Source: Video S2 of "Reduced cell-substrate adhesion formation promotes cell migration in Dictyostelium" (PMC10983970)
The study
The authors examine PaxillinB, the Dictyostelium discoideum homologue of the focal adhesion scaffold protein Paxillin, by imaging tagged full-length and truncated versions in living amoebae and measuring adhesion and migration.

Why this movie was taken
It is part of the basic description of where PaxillinB is in the cell. The cells lack their own PaxillinB (paxB-) and express GFP-tagged full-length PaxillinB from an actin15 promoter. They were starved for a few hours in development buffer, then placed on a glass-bottom dish. Imaging is by total internal reflection fluorescence (TIRF), which excites mainly a thin layer next to the glass. One greyscale panel, labelled GFP:paxB; brighter means more GFP:PaxillinB signal. One image every 3 s for 3 min, played at 10 frames per second; many file frames are repeats (118 frames, about 61 distinct). No clock is printed. Scale bar 10 µm. The yellow arrowheads in the first frame were added by the authors; their meaning is not stated for this movie.

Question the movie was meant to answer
How is PaxillinB distributed at the cell surface facing the glass, and does that distribution change while the cell migrates?

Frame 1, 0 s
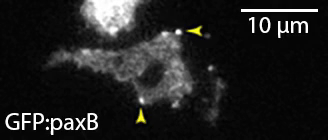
A starved Dictyostelium amoeba crawls by pushing out actin-driven pseudopods, gripping the surface briefly and pulling in its rear. It lacks canonical integrins; in other work, integrin-like Sib proteins and talins link the glass to actin, and PaxillinB, like animal paxillin, is thought to act as a scaffold at such contacts. Here GFP:PaxillinB replaces the missing native protein, and TIRF reports mostly what lies close to the glass, so the movie can test whether PaxillinB gathers at discrete sites and whether these persist or turn over as the cell moves.

At the start, the central cell holds PaxillinB in two pools. A diffuse, mottled pool fills the ventral footprint, probably cytosolic plus loosely cortical protein, while a few compact puncta stand out at the margin, including the two the authors marked. These are candidate adhesion sites, though one frame cannot show that they are anchored. The dark oval in the footprint is probably membrane lifted off the glass or an excluding organelle such as a vacuole. The cell is polarised, with a broad end and a narrow extension, probably front and tail. Faint separate patches beyond the broad end may be pseudopod tips touching down. The neighbour is far brighter, probably from higher expression or closer contact.

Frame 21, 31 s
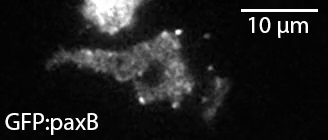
PaxillinB's mottled ventral pool rearranges within seconds, while its puncta have so far stayed put. The file holds its first image for 20 frames, so only one 3 s step separates this image from the start. In that step the two author-marked puncta and the neighbouring marginal ones keep their places on the glass, whereas a short streak near the broad end has given way to separate blobs and the dark oval has become a little smaller and less distinct. This fits a loosely held pool that exchanges quickly through cytosol and cortex, or a ventral membrane shifting closer to or farther from the glass. The cell body has barely advanced and 3 s is short, so stationary puncta do not yet show anchorage.

Beyond the broad end, the faint patch has widened and its outer edge has moved slightly outward, supporting the idea of a pseudopod actively spreading on the glass, joined to the body by membrane above the TIRF layer. The two isolated spots nearby have stayed fixed, and the one nearer the patch has dimmed by about a quarter; they could be contacts beneath raised membrane, filopodial tips or material left on the glass.

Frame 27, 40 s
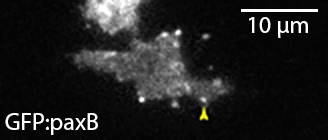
The cell is moving forward and forming a new contact as it goes, over about 18 s of real time. The pseudopod beyond the broad end is now continuous with the body: the gap at the glass filled in over about 9 s, confirming the earlier suspicion that both belong to one cell, probably as the raised membrane between them settled down. Within the pseudopod, a faint PaxillinB spot brightened over roughly 12 s and then stayed in place while the membrane on that side withdrew around it, leaving it at the edge; the authors now mark it. This suggests local recruitment to a nascent adhesion, although closer apposition to the glass could contribute to the brightening.

Meanwhile the tail tip has retracted about 3 µm, roughly 9 µm/min, probably by myosin II contraction, yet the older marginal puncta have not moved, which strengthens the case for anchorage. A bright spot also appeared on the tail's margin within the first few seconds and has stayed at one place on the glass while the tail tip slid toward it; it is now dimmer but still there, so the retracting rear carries a fixed site too. The dark oval has filled in, fitting resettled membrane or a departed or emptied vacuole.

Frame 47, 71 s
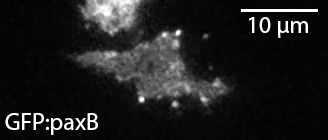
The cell continues the same movement, and its contacts are unchanged. The file holds the previous image for 20 frames, so only one 3 s step has passed and the near-stillness is not a pause. In that step the tail tip has drawn in by about another 0.4 µm while the pseudopod tip has hardly moved.

The newly marked PaxillinB spot is at the same place on the glass, now with a short, dimmer extension reaching outward, probably membrane settling around it or PaxillinB added to the contact. It has been recognisable at this site for about 20 s, consistent with a nascent adhesion that has lasted that long. A second, less contrasted punctum sits on the pseudopod's upper margin. The tail's marginal spot also persists at a fixed site, although the tail tip has slid about 3 µm since the start, which argues that it is held to the glass rather than carried with the membrane.

The older marginal puncta have kept their places for about 24 s. One of them remains bright beyond the footprint, probably under raised membrane or on a thin retraction fibre, though detached material is possible. The mottled ventral pool has again changed between these fixed sites.

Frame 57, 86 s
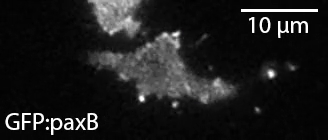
The cell is pulling in its rear while PaxillinB puncta appear on the glass several micrometres ahead of its pseudopod. Over these 30 s the tail tip has shortened by about 2.5 µm, nearly half of it in a single 3 s step, probably through myosin II contraction, while the pseudopod tip has advanced less than 1 µm. The fixed spot on the tail's margin faded early in this interval, having lasted about 30 s.

The first distant punctum appeared about 5 µm ahead of the pseudopod at 30 s of real time, brightened over roughly 12 s and then moved only about 0.3 µm; two more followed within about 20 s. They are probably first contacts of filopodia or raised membrane touching down; in other work PaxillinB is found at filopodial tips as well as ventral foci [PMC9197732]. Recruitment and closer apposition could both brighten them. No clear link joins them to this cell yet, so another arriving cell is possible. One isolated spot beside the body faded, then became a thin streak pointing toward the body, fitting a filopodium or retraction fibre more than detached debris.

The older lower-flank puncta and the pseudopod's marked site hold their places; the marked site looks blurred in this last image only, too brief to call a loss. On the neighbour-facing flank, by contrast, the marked punctum has slid about 0.4 µm inward with the margin. The neighbour has extended a small lobe while its opposite flank withdrew.

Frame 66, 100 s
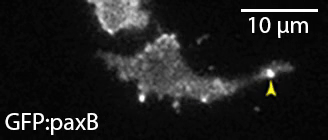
The cell is extending forward over a contact it had already made. A thin bridge of PaxillinB signal now joins the pseudopod to the distant puncta, first faint at about 69 s of real time and clear by 75 s, which makes the earlier alternative of another arriving cell unlikely. As with the first pseudopod, the tip touched down first and the membrane between probably settled or filled with cytoplasm afterward.

The brightest distant PaxillinB punctum, now marked by the authors, has held its place for about 50 s while membrane spread around and beyond it, as expected for a new adhesion. The outermost punctum instead merged into a diffuse band, so not every first contact stays compact. The site on the pseudopod's lower margin that the authors marked earlier is bright again at the same place, so its blurring at 54 s was momentary and that contact has persisted.

Behind, the tail tip has drawn in about another 1 µm, while the brightest lower-flank punctum stays almost fixed. On the neighbour-facing flank the marked punctum has dimmed and kept moving inward with the margin, now about 0.8 µm from where it began to slide, so it is gripping less firmly than the others or is tied to the membrane rather than the glass. The streak beside the body lengthened, then shortened, supporting a filopodium or retraction fibre. The neighbour's lobe reached toward this cell at about 60 s, then largely withdrew or lifted off within seconds.

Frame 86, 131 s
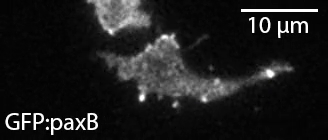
The cell's link to its forward contact has thickened abruptly. The file holds the previous image for 20 frames, so only one 3 s step separates the two and the unmoved pseudopod and tail tips say nothing about a pause. In that step the faint bridge became a continuous, tapering arm, its thinnest part about half as bright again, probably because more cytoplasm entered it or its membrane settled closer to the glass. The PaxillinB punctum in this arm has held its place for about 54 s since it appeared and remains at least as bright, which fits a stabilised adhesion, perhaps bearing tension, though force is not measured here.

The lower-flank puncta and the one on the pseudopod's lower margin also stay fixed, while the mottled ventral PaxillinB between them rearranges even within these few seconds. The compact spot on the pseudopod's upper margin is not new: it has sat near the same place for about a minute. An isolated spot below the arm has lost about half its signal in the same step, so contacts can differ in how long they last.

The streak beside the body now reads as a thin line reaching almost to the cell margin. Because it had been longer earlier and shortened only seconds ago, it is probably an existing filopodium or retraction fibre moving in and out of the TIRF layer rather than one growing anew.

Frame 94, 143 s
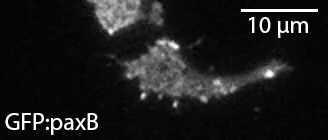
The cell is now releasing its rear, leaving thin membrane threads on the glass. Over these 24 s the broad tail end thinned, from about 87 s of real time, and its main body has drawn in by about 2.5 µm, probably through myosin II contraction; the faint strands left behind fit retraction fibres still attached at their ends. The pseudopod tip has not advanced, but the arm has widened, perhaps as cytoplasm moves forward, and its PaxillinB punctum has not shifted.

The brightest lower-flank punctum, bright for about 100 s from the start of the movie, has dimmed in the last few seconds. It had already crept inward by a few tenths of a micrometre while bright and moved slightly further as it dimmed, so some slippage may precede its release. Its outer neighbour and the puncta on the pseudopod's margins show no such creep. On the flank facing the neighbour, the older puncta have joined into a bright arc of PaxillinB that drew inward about 0.7 µm with the margin and is now parting in two. It behaves more like cortical enrichment or a membrane fold than an anchored contact.

The isolated site below the arm fell to background for about 12 s and has begun to reappear at the same place. The neighbour's lobe now appears as a separate patch, probably because the membrane joining it to the body lifted off the glass.

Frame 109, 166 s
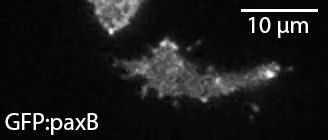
The cell is taking apart its older rear and flank contacts while keeping its forward one. Over these 45 s the brightest lower-flank PaxillinB punctum, already dimming, was gone within about 10 s, whereas its outer neighbour faded gradually to about half brightness nearly where it stood. This fits PaxillinB leaving old contacts at different rates, although membrane lifting off the glass would also dim them. Short, dim processes now reach back to the first site without rebuilding a compact punctum. The tail has become a fringe of thin threads, probably retraction fibres plus partly resettled membrane.

The arm's punctum has stayed put for about two minutes since it appeared while the arm broadened; its thin tip is breaking up, leaving a small separate spot. The pseudopod's upper-margin punctum brightened near 141 s of real time before easing back. A faint isolated spot beside the pseudopod, present from the first image, has not moved, and the cell margin has now spread up to it.

The arc on the flank facing the neighbour split into two spots that held within about 0.3 µm for 45 s as the margin bulged between them. They may be contacts after all, weakening my earlier cortical reading.

The neighbour's lobe rejoined its body by about 117 s, then withdrew by about 138 s. The isolated site below the arm has strengthened into a small irregular patch, perhaps a filopodium settling there.

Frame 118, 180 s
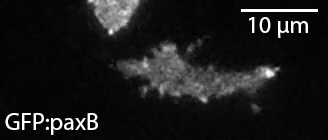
The cell ends the movie still anchored at the front while its rear remodels. The tail's threads lingered until about 174 s; within the next 3 s a smooth, dim lobe spread back about 1 µm along them. This may be resettling membrane, a bleb or a small protrusion, so rear withdrawal is not one-way. At the tail's base, a PaxillinB punctum sharpened over about 10 s and held its place through both movements, fitting a newly reinforced contact.

On the flank facing the neighbour, the paired PaxillinB spots stayed bright until about 162 s, then faded by roughly a third by the end without vanishing. As they faded, one slid inward by about 0.6 µm and converged on the other, as the margin drew in. That resembles weak or slipping contacts, or a contracting cortical fold, more than sites released where they stood. The upper-margin punctum at the pseudopod's base dispersed over about 10 s after lasting more than two minutes.

The arm's punctum has now persisted for about 150 s, and the one on the pseudopod's lower margin for nearly three minutes. PaxillinB thus marks sites lasting from seconds to minutes within a changing ventral pool; in other work PaxillinB foci are likewise long-lived and stationary [PMC9197732]. The arm's thin outer tip has withdrawn to just beyond its punctum. The streak beside the body faded and returned, probably as a filopodium or fibre moved in and out of the TIRF layer.

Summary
PaxillinB occupies two pools at this amoeba's ventral surface: a mottled pool that rearranges within seconds, and compact puncta, most of which stay fixed on the glass while the cell moves past them. Times here count each 3 s image once; the file holds three images for 20 frames each, so the labels run up to about 48 s late and three apparent pauses are not real. At 0 s the puncta lie mainly along the flanks. By 15 s (labelled 37 s) the pseudopod joined the body at the glass, and a marginal punctum formed within it that lasted to the end. From 30 s (labelled 74 s) new puncta appeared several micrometres ahead; a thin bridge reached them by 69–75 s and widened into an arm.

The tail drew in by about 9 µm in steps, leaving threads by 108 s, probably through myosin II contraction. The neighbour-facing puncta slid inward with the margin from about 30 s, merged into an arc near 90 s, split into a pair and faded after 162 s. The brightest opposite punctum was gone by about 117 s, while the arm's lasted 150 s, to the end. The cell thus makes front contacts and releases older ones as its footprint shifts about 6 µm toward the arm in three minutes.

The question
The distribution is shown clearly: GFP:PaxillinB is diffuse across the ventral footprint and concentrated in small puncta, mostly at margins and protrusions. It changes as the cell migrates: new puncta appear in or ahead of the pseudopod (3–50 s), stay put as membrane moves over them (the arm's for 150 s), and fade at the lower flank (102–162 s). Signal in the body did not fall overall, so bleaching does not explain these losses.

For migration the answer is partial. This is one slow cell, about 2 µm/min net, and the movie shows neither force nor adhesion directly. Without a membrane marker, recruitment cannot be separated from closer contact with the glass. Expression from the actin15 promoter may exceed native levels, and PaxillinB overexpression has been reported to impair adhesion [PMC9197732].

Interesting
1. A site can go dark and return. The isolated site below the arm fell to background at about 87–96 s and was back within roughly 0.3 µm by 105 s. PaxillinB may reload onto a lasting contact, as its exchange at puncta is fast (half-time about 2 s) [PMC12505270], or membrane may bob. Moderately sure of the return, unsure of the cause. Test: two-colour TIRF with a membrane marker and talin.

2. Contact precedes visible spreading. The arm's punctum appeared about 5 µm ahead of the pseudopod some 40 s before the bridge, so a filopodium or raised membrane may choose the next foothold. Fairly sure of the order at the glass. Test: combined TIRF and confocal or lattice light-sheet imaging with an actin marker, with and without filopodia (for example, cells lacking DdMyo7, which filopodia require [PMC8352590]).

3. Puncta grip unequally. The pseudopod's lower-margin site held within about 0.1 µm; the brightest lower-flank punctum crept inward 0.2–0.35 µm over about 100 s, then lost its signal in about 12 s; the marked neighbour-facing punctum slid about 0.8 µm with the margin. Slippage may precede release. Low confidence, from few puncta. Test: traction microscopy, tracking many puncta in myosin II-null cells, and VinculinB co-imaging, since VinculinB-positive puncta last longer [PMC12505270].

